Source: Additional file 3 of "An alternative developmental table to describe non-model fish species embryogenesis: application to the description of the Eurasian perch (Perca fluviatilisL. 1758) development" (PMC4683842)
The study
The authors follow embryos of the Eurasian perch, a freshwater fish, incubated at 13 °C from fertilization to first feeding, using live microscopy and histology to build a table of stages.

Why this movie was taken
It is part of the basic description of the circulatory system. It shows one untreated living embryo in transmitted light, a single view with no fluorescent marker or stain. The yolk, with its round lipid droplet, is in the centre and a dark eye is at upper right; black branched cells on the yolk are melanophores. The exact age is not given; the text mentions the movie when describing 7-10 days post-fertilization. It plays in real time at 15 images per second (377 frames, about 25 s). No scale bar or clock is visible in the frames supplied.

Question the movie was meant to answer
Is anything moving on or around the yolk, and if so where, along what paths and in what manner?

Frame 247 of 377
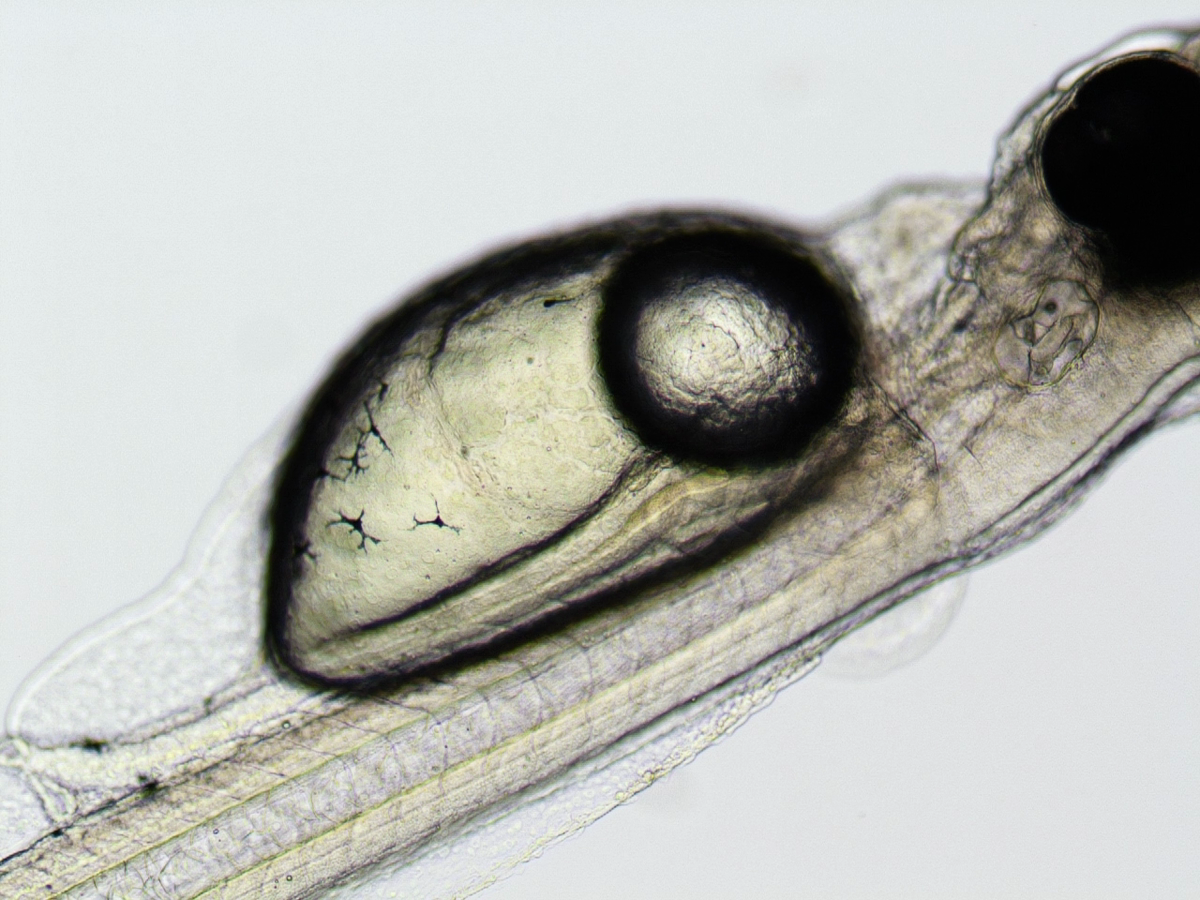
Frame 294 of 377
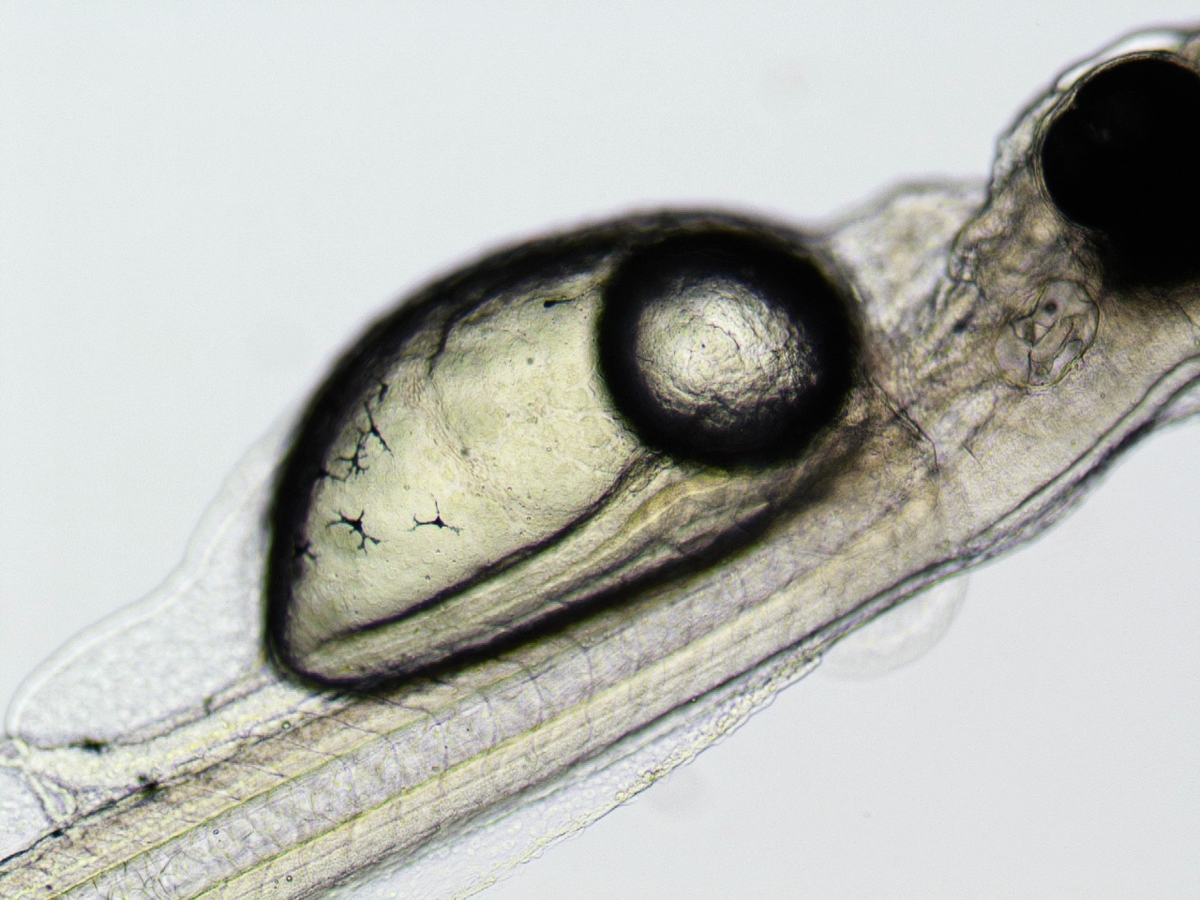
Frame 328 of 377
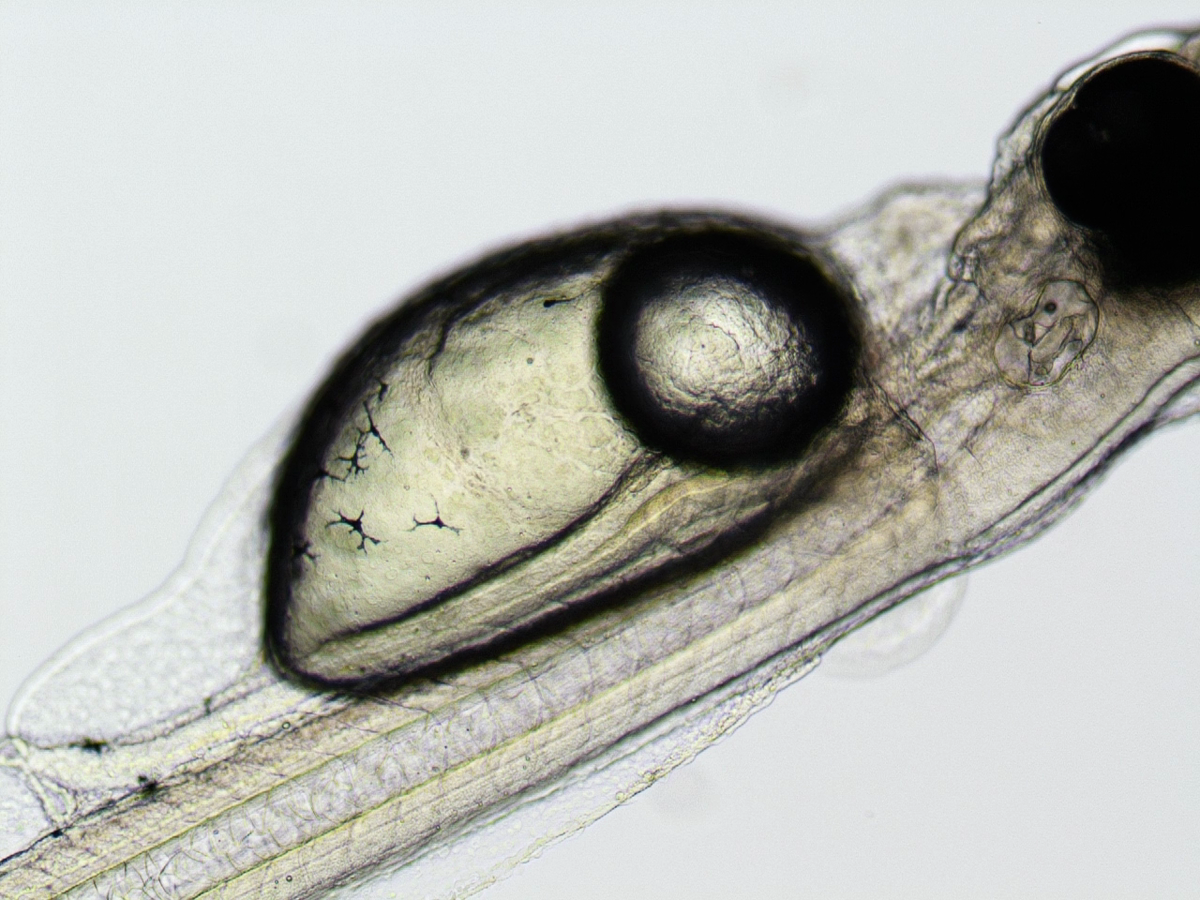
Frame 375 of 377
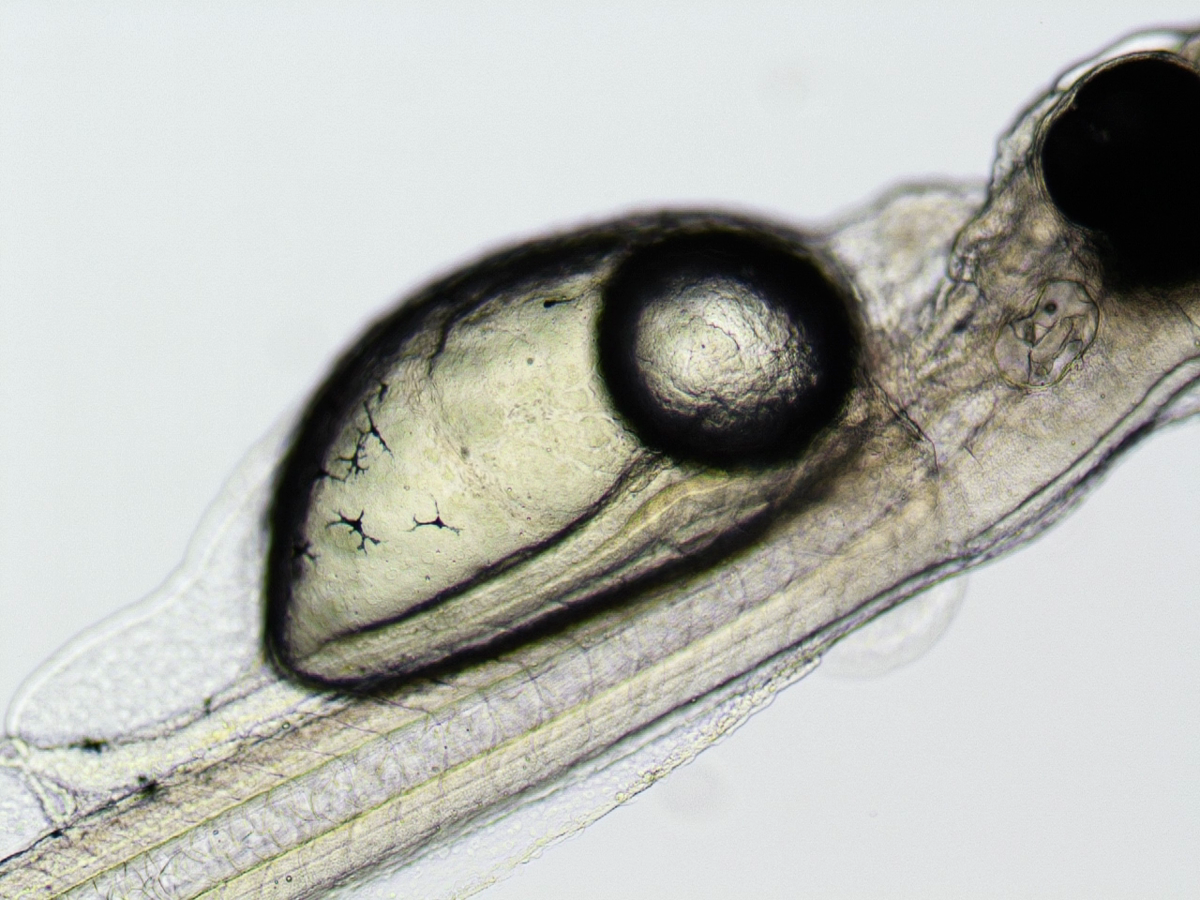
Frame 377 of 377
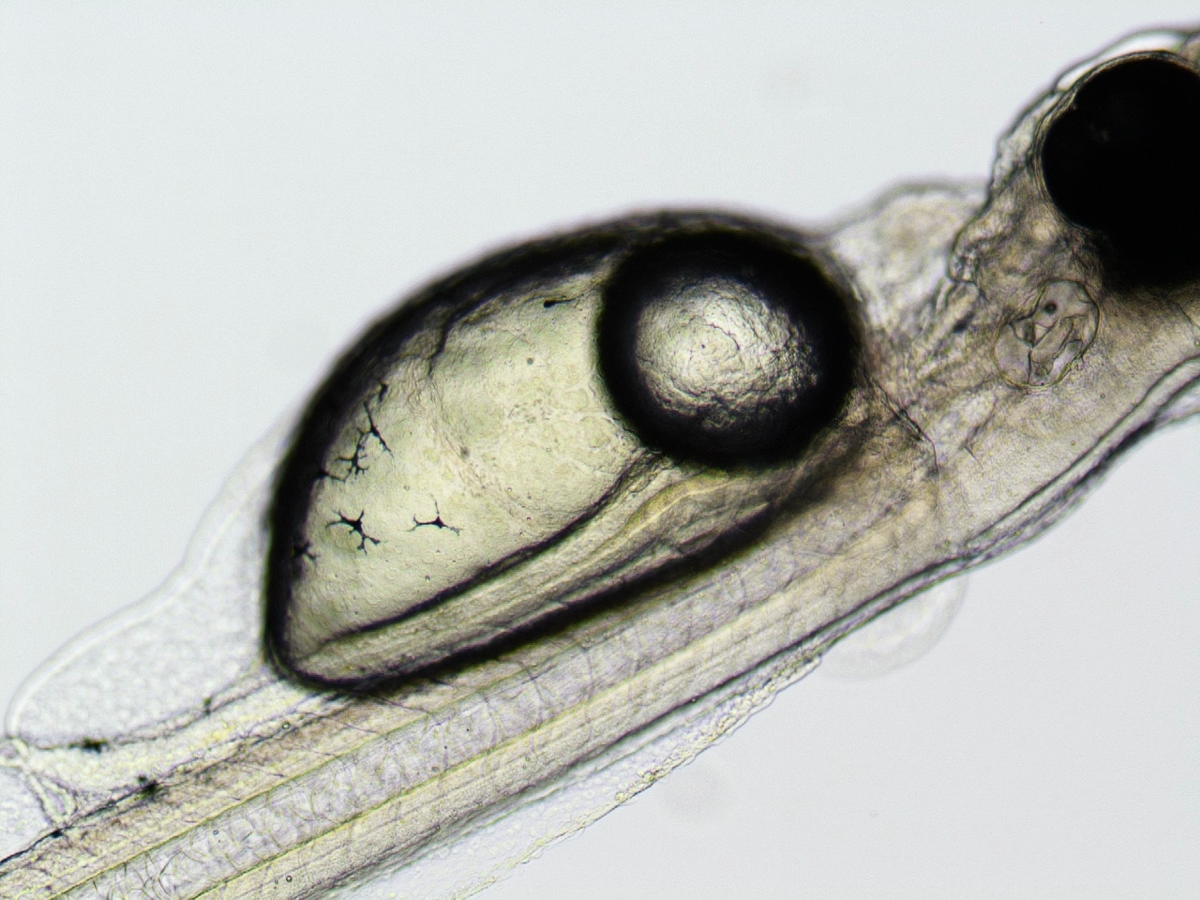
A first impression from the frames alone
Gut venous flow almost stops within about a second while the heart keeps beating. Frames: cells in this vessel had been running headward, then braked at about 21 s to a creep that lasts to the end. The heart rate, trunk vein and yolk channels continued, so the pump did not fail. Known: flow through a vascular bed depends on its arterial supply and its outflow resistance. Inference: one drainage bed can idle on its own at this stage. Arterial narrowing, a downstream jam near the probable liver, raised outflow pressure, or an early vasomotor response are all possible. If it recurs spontaneously, it would suggest gut perfusion is regulated or unstable before feeding begins.

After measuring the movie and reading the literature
Gut blood flow fades, heart keeps beating
In one live perch embryo, blood in the vein under the gut slowed to about a sixth of its early speed by the end of a 25-second film, while the heart kept beating and blood kept moving in the trunk vein and on the yolk.

In one perch embryo, 3 of 3 measured stretches of the vein under the gut slowed by about 80-85% by the end of the film. Motion maps separate this vein from the trunk vein, aorta and yolk channels. Its cells run headward at about 4-5 px/frame early and creep at 0.4-0.8 px/frame in the last four seconds.

The slowing is mainly local. The heart beats at 1.04-1.11 Hz. The trunk vein keeps moving, though its late measurement is weak, and one yolk limb is steady while the other slows by about 30%. Aortic speed could not be measured.

The sudden stop first reported is the last step of an uneven decline. Flow dipped, recovered to near 4 px/frame in two stretches at frames 215-280, roughly halved by 280-318, then braked along the vessel at 318-345. The operator refocused from frame 318. That does not explain the result: speed falls inside the fixed-focus stretch 212-316, and single cells creep through later focus settings.

What caused it is untested. The outlet is hidden, vessel walls are unlabelled, the film ends before any restart, and no other movie shows this vein. Loss of inflow fits best, at about 55%. Both visible loops at the rear of the gut fade, the rear tip of the vein loses motion, and stationary cells build up there. A trunk-side gut vessel also fades, its cells ending in a to-and-fro shuttle without net advance. The vein does not widen.

Several results go against this. The loops were faint, and the vein ran fast again after they had faded. Tracking in the rear of the trunk-side vessel fails early too, and the shuttle record is too short to tie to the heartbeat. A block at the outlet remains possible at about 25%. Gut-wall tone is a possible trigger, as the rectum shifts more than its surroundings. Warming or handling may be involved.

The passages and two figures of the source examined do not mention gut flow changing. The nearest opened paper shows flow halting in single branches of the zebrafish gut plexus before pruning. What is left as new is a whole gut vein slowing in seconds, seen once. Whether it is regulated, accidental or caused by filming is open.

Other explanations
1. Outflow block or raised back-pressure at the liver/yolk outlet (about 25%). For: final braking is simultaneous in 3 of 3 stretches; trunk-side cells shuttle; one yolk limb also slows about 30%. Against: vein not distended, rear tip fades first. Untested: outlet not visible.

2. Posterior gut-wall tone squeezing the loops (a sub-case of inflow loss, about 20% within the 55%). For: the rectal melanophore shifts about 1.5 px tailward between frames 90 and 310, against about 0.3 for trunk and under 0.1 for yolk; a rectal jerk at frame 61. Against: no displacement of the gut wall at the braking time; part of the shift may be focus.

3. Active vessel constriction after lamp warming, low oxygen or handling. For: heart rate rises 1.04 to 1.11 Hz; Methods warn of warming. Against: no measurement of tone; cannot be separated from other inflow causes.

4. Plugging by packed cells (about 10%). For: stationary column grows from the tail end. Against: equally a result of lost inflow.

5. Focus, duplicate-frame or drift artefact (under 5%): against it, the fall within fixed focus and late single-cell tracking.

6. Pump failure (under 5%): heart, trunk vein and yolk continue. A mild general fall in output could add to the slowing, since one yolk limb slowed, but cannot give 80%.

7. Developmental pruning of loops: flow halts before pruning in zebrafish, but whole-bed slowing over seconds is too fast; unlikely.

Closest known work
NEAREST OPENED: PMC4401649, zebrafish subintestinal vein plexus: flow falls and halts in single branches before they are pruned. Same: flow lost in gut vessels with circulation continuing. Left as new: slowing of a whole gut vein over seconds, in perch, without evidence of pruning.

PMC13723401 (opened): the zebrafish plexus is fed by the supraintestinal artery and fills front to back over hours. Same layout; opposite direction and slower; no seconds-long shut-down in the passages read.

PMC4892660 (opened): smooth-muscle defects change aortic flow in zebrafish larvae at 4-6 dpf. Shows muscle can set resistance; not gut-specific or spontaneous.

PMC3033377 (opened): in infected zebrafish larvae flow slows and stops while the heart beats. Same dissociation; differs as disease, whole body, hours.

PMC3302773 (abstract only): in an adult Antarctic fish gut flow rises 88% after feeding with lower gut vascular resistance. Adult, opposite sign.

Searches gave no spontaneous gut-flow arrest in a fish embryo; one planned search on spontaneous flow stops was not run because the allowance ended.

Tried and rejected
Single-pair tracking of fast early flow aliases and is upset by uneven capture timing; multi-lag windows were used instead. It gave lower rear readings (1.1 at frame 264, 0 at 312) than a check. Aortic speed unresolved. Zero caudal-vein readings after frame 320 disappeared with a narrower path, though scores stayed weak. Shuttling at heart rate in the gut vein itself: not found, residual peaks were 0.57, 1.33 and 0.86 Hz. Motion activity was not used as a speed because it also follows focus. MOESM4 arc looked like intermittent gut flow in maps but is moving wall folds. Vein widening: none; it is if anything slightly narrower late.

